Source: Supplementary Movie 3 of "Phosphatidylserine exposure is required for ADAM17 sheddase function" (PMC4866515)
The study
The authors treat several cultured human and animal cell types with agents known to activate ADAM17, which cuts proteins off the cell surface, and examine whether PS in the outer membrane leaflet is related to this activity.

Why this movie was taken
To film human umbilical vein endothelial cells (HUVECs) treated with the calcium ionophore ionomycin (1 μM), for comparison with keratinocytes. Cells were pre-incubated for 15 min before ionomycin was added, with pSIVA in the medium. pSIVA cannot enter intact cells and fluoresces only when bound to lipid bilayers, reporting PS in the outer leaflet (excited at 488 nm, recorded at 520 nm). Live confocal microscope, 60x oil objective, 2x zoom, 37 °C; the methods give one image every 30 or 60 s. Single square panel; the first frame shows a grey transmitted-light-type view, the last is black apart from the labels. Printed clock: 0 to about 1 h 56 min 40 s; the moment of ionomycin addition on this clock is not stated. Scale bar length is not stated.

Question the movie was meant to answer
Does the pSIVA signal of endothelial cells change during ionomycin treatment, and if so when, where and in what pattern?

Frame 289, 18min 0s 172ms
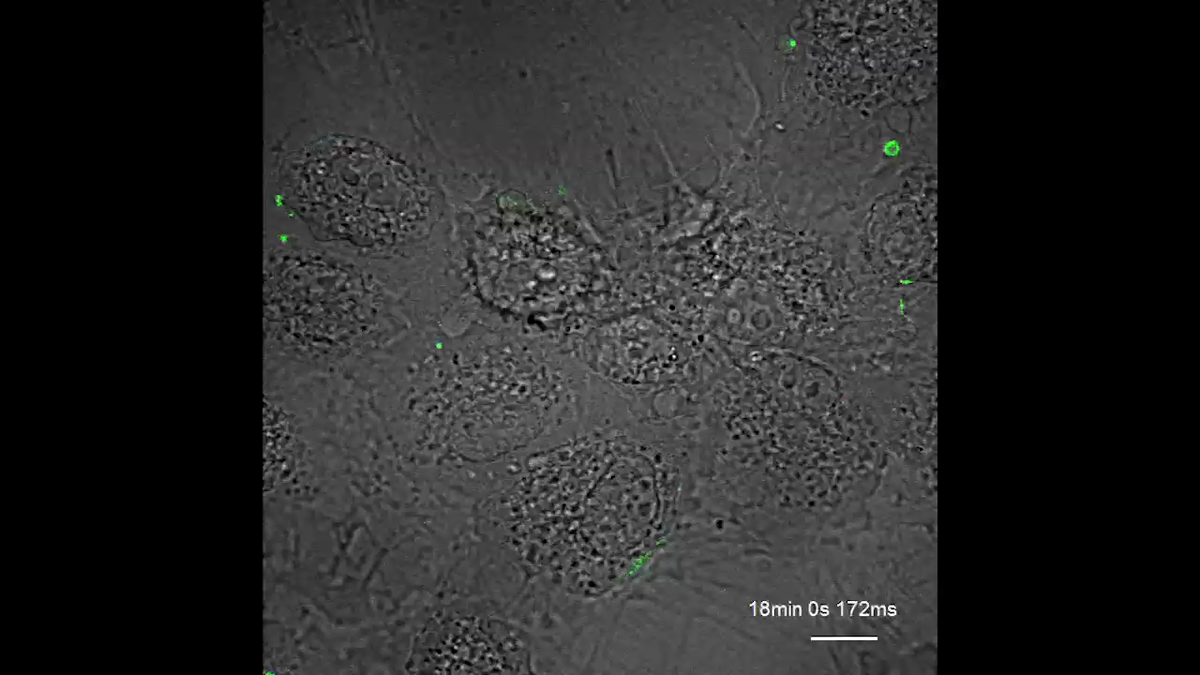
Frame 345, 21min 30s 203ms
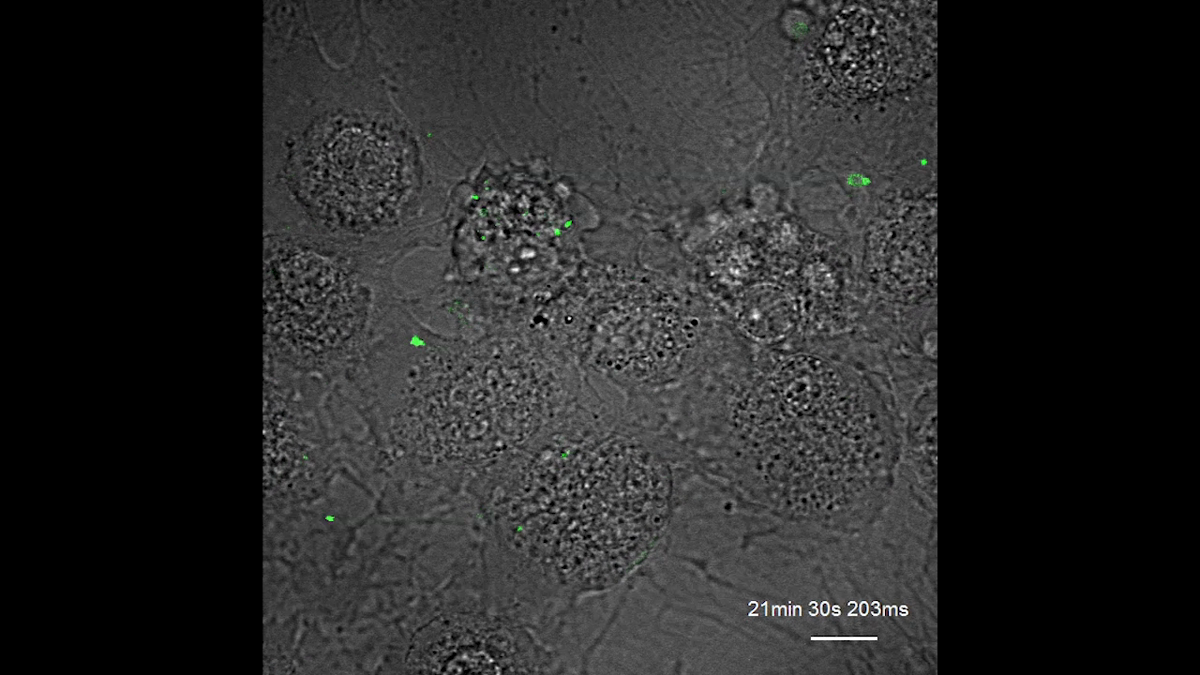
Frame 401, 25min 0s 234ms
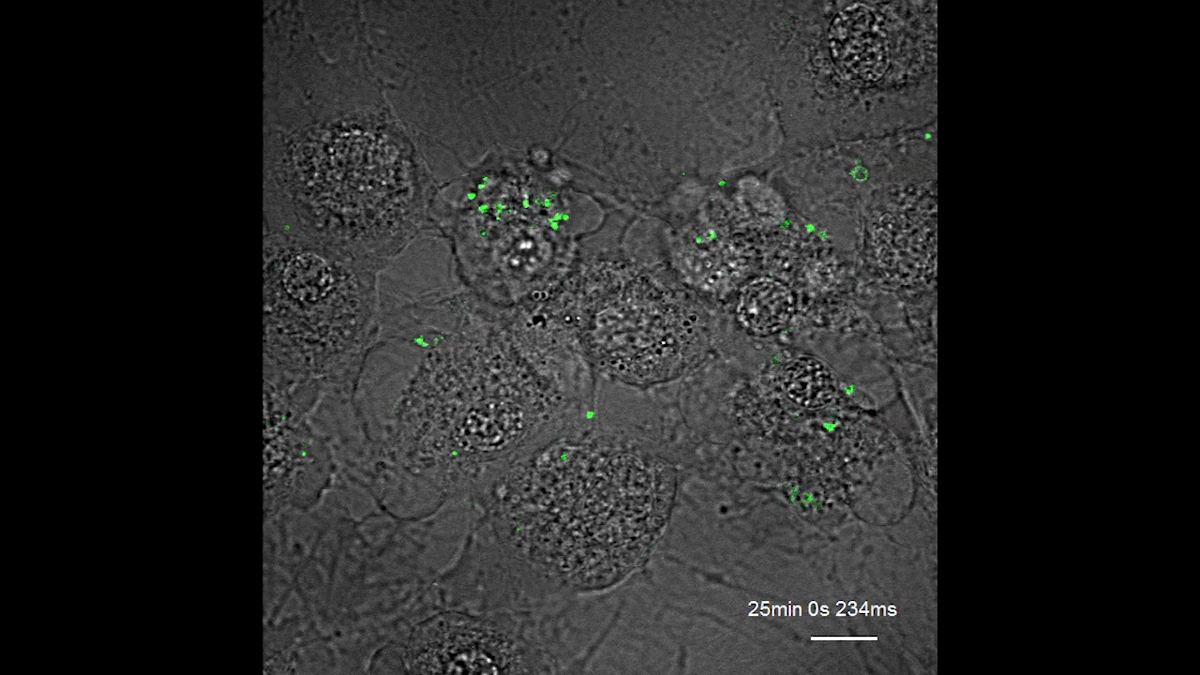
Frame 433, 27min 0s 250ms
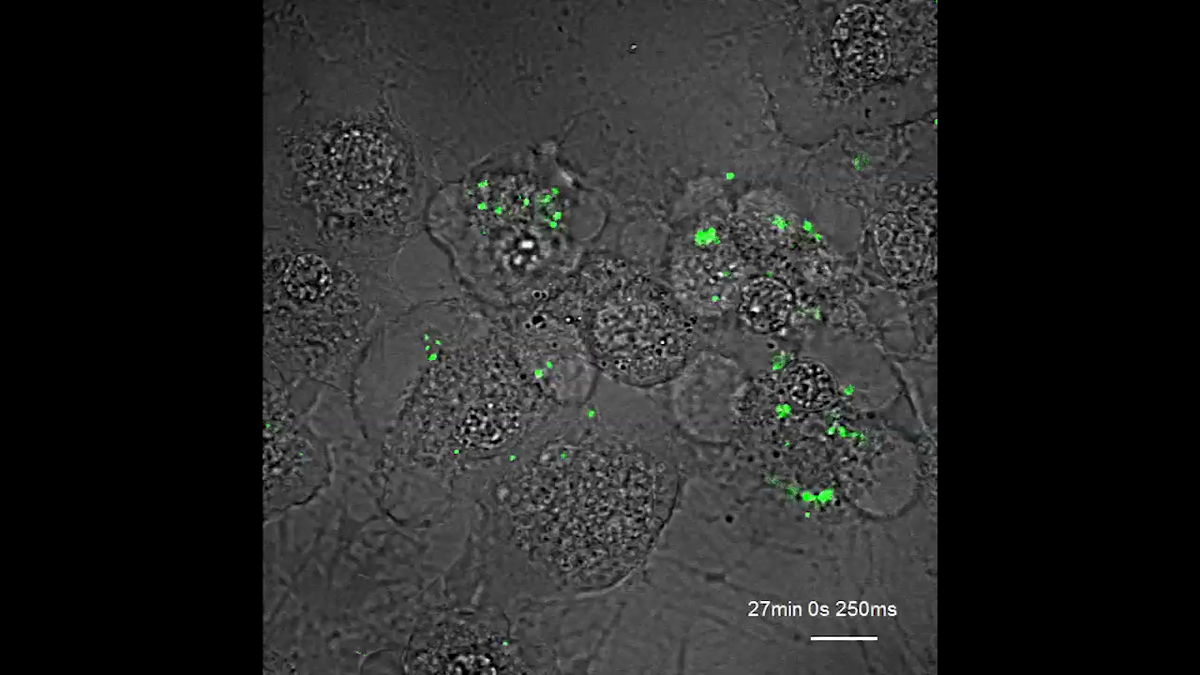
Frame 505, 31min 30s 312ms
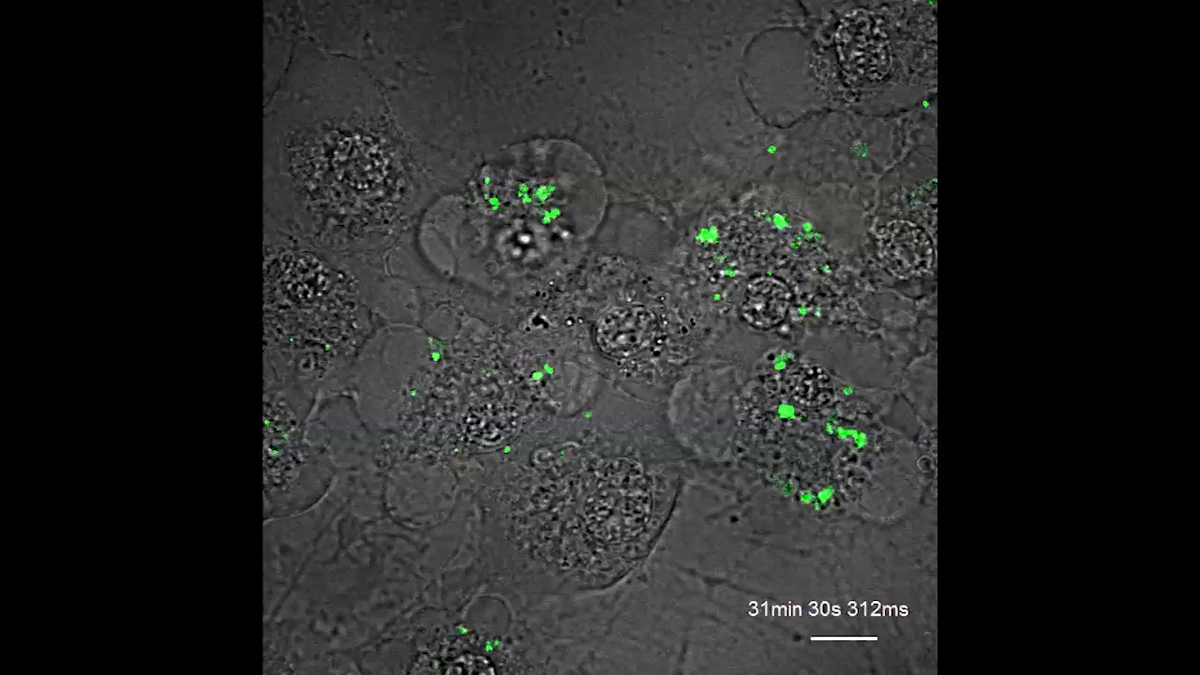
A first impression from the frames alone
PS accessibility comes in two phases with different geometry: fading clusters, then growing outlines. Seen: pSIVA clusters peak at about 33 min and fade to a trough at about 62-67 min. Thin outlines of cells and blebs then grow to about twice the early peak by the last image. Known: calcium can activate scramblases and inhibit flippases, and flippases need ATP. Inference: a local calcium-driven phase may give way to a slower, cell-wide failure of lipid asymmetry. Bleaching, probe loss and display scaling could shape the trough, but they do not by themselves explain the change from clusters to contours. If ADAM17 activation follows PS, two phases would predict two windows of shedding.

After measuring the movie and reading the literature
Endothelial cells: fading lipid patches, then growing outlines
In one filmed field of human endothelial cells given a calcium ionophore, bright stationary patches of a surface-lipid signal appeared and faded in 6 of 10 cell regions, and thin glowing outlines then grew in all 10, including 4 that had few or no patches.

The tests that would settle the cause (late-added probe, z-stacks, bleaching control, calcium, ATP and viability readouts, a second HUVEC movie) are absent, so what follows is a pattern from one field.

After ionomycin, endothelial cells contract, round and bleb. From about 22 min stationary phosphatidylserine (PS) patches brighten over the granular cell bodies, peak near 32.5 min and sink to a field trough at 62-66 min. Thin lines then trace cell and bleb edges, reaching 1.9 times the early total by 116 min. The late signal is broader and dimmer; above a high threshold it covers slightly less area than the early one.

The count narrows the claim. The outlines rise in 10 of 10 regions, but patches that appear, fade and are followed by outlines occur in 6 of 10; four regions show hardly any early phase. Late area exceeds early area in 7 of 10. The second phase therefore does not need the first.

Nor does one phase simply give way to the other. Of 22 outline segments, 11 start before the trough and 11 at or after it, spread from 40 to 88 min. The trough is a falling and a rising curve crossing, not a pause. Separation in space is also incomplete: a third of early pixels adjoin late ones, 6 of 23 patch sites become bright again, and a faint rim patch precedes the patches in one cell.

The outlines are the firmer biology. They show that probe was still available, and they accompany swelling and giant clear blebs. Loss of lipid asymmetry in injured cells fits best, by inference.

The fading is ambiguous. All 23 patches fall below half, at rates differing fivefold, which argues against one bleach rate but not against bleaching with exchange. Transmitted texture is lost in two of three patch-bearing cells, and in patch-free ones, so patches may have left the section; in the third cell texture persists while patches fade. Withdrawal of PS is possible but not shown.

One of four other movies, ethanolamine-starved PSA-3, partly echoes the sequence, and the source plots that two-step curve in Fig. 3b. HaCaT with ionomycin goes to lasting outlines. All stop at 45 min.

The source calls the HUVEC pattern only 'distinct'. Its HUVEC shedding data with ionomycin are 30-min endpoints, so two shedding windows are untested. Transient and injury-linked PS exposure are already known. What remains is an undescribed HUVEC example of a known kind.

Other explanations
1. Bleaching or quenching of early-bound probe (about 35% as main cause of the fade). For: patches dim in place over tens of exposures; fixed masks also fade from 28 to 43 min in HaCaT+melittin (56 to 22), PSA-3+ethanolamine (39 to 26) and starved PSA-3 (60 to 20). Against: half-falls of 4-22 min in one field do not fit one uniform rate; HaCaT+ionomycin loses only 9%, though settings may differ and probe may exchange. No bleaching control. It cannot make new outlines.
2. Shape or height change moving patches out of the section (about 30%). For: texture loss in 2 of 3 patch cells; 17 of 23 sites stay dark late. Against: 1 of 3 keeps its texture yet fades; whole-field sharpness steady.
3. True flippase-driven reversal (about 25%): not separable here from 1, 2 and 4.
4. Shedding or internalisation (about 10%): floating green particles occur, but patches mostly dim in place.
5. For the outlines, slow probe access or binding (about 10-15%). Against: HaCaT outlines label within minutes. For: outline onset is staggered over 48 min, and late-added probe was not tried.
6. Display scaling or lamp drift: under 5%.

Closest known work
Nearest opened: PMC4866515 (source). Same: puncta waves in HaCaT and a two-step PSA-3 curve (Fig. 3b). Left as new: the patches-then-outlines sequence in HUVEC with its times, visible in their movie but not described.
PMC13738708 (opened, abstract only available): ionomycin exposes PS in nearly all endothelial cells; same stimulus and cell class, no phases or geometry given.
PMC7904182 (opened, passages): calcium-driven PS on swelling necrotic worm neurons; its 'two steps' are calcium sources, not patches then outlines.
PMC6345885 (opened, passages): Jurkat ionomycin, PS exposure within about a minute, membrane expansion, then ectosome shedding; no such late outline rise in passages read.
PMC8448818 (opened, passages): retinal neurons, 2 h ionomycin, PS in blebs; no fade and second rise in passages read.
PMC3737209 (opened, passages): calcium-triggered transient PS in mouse eggs, receding to patches over hours; reverse order.
PMC8880048 (opened, passages): transient PS exposure versus irreversible exposure on ATP depletion; ANO6 knockdown in HUVEC lowers ionophore-driven TNFR1 release.
Not opened, abstracts only: PMC12087989, PMC12592367, PMC10113483.

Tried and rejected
Display or lamp drift (about 10%). Threshold choice (trough at four of four thresholds). One uniform bleach rate (half-falls 4-22 min); variable bleaching is not rejected. Exhaustion of probe in the medium (late total exceeds the first). Whole-field defocus (sharpness steady); local height change not rejected. A quiet gap between phases (11 of 22 outline tiles start before the trough). My own earlier wording of a single start at 46 min (onset runs 40.5-88.4 min). Repetition in HaCaT+ionomycin and ethanolamine-fed PSA-3 (92% and 77% of 28-min pixels lie near 43-min signal; but the very first, 19-min, masks halve there too, 44 to 21 and 37 to 17, without a field trough). No patches-then-outlines report in endothelium found in ten searches of open literature.

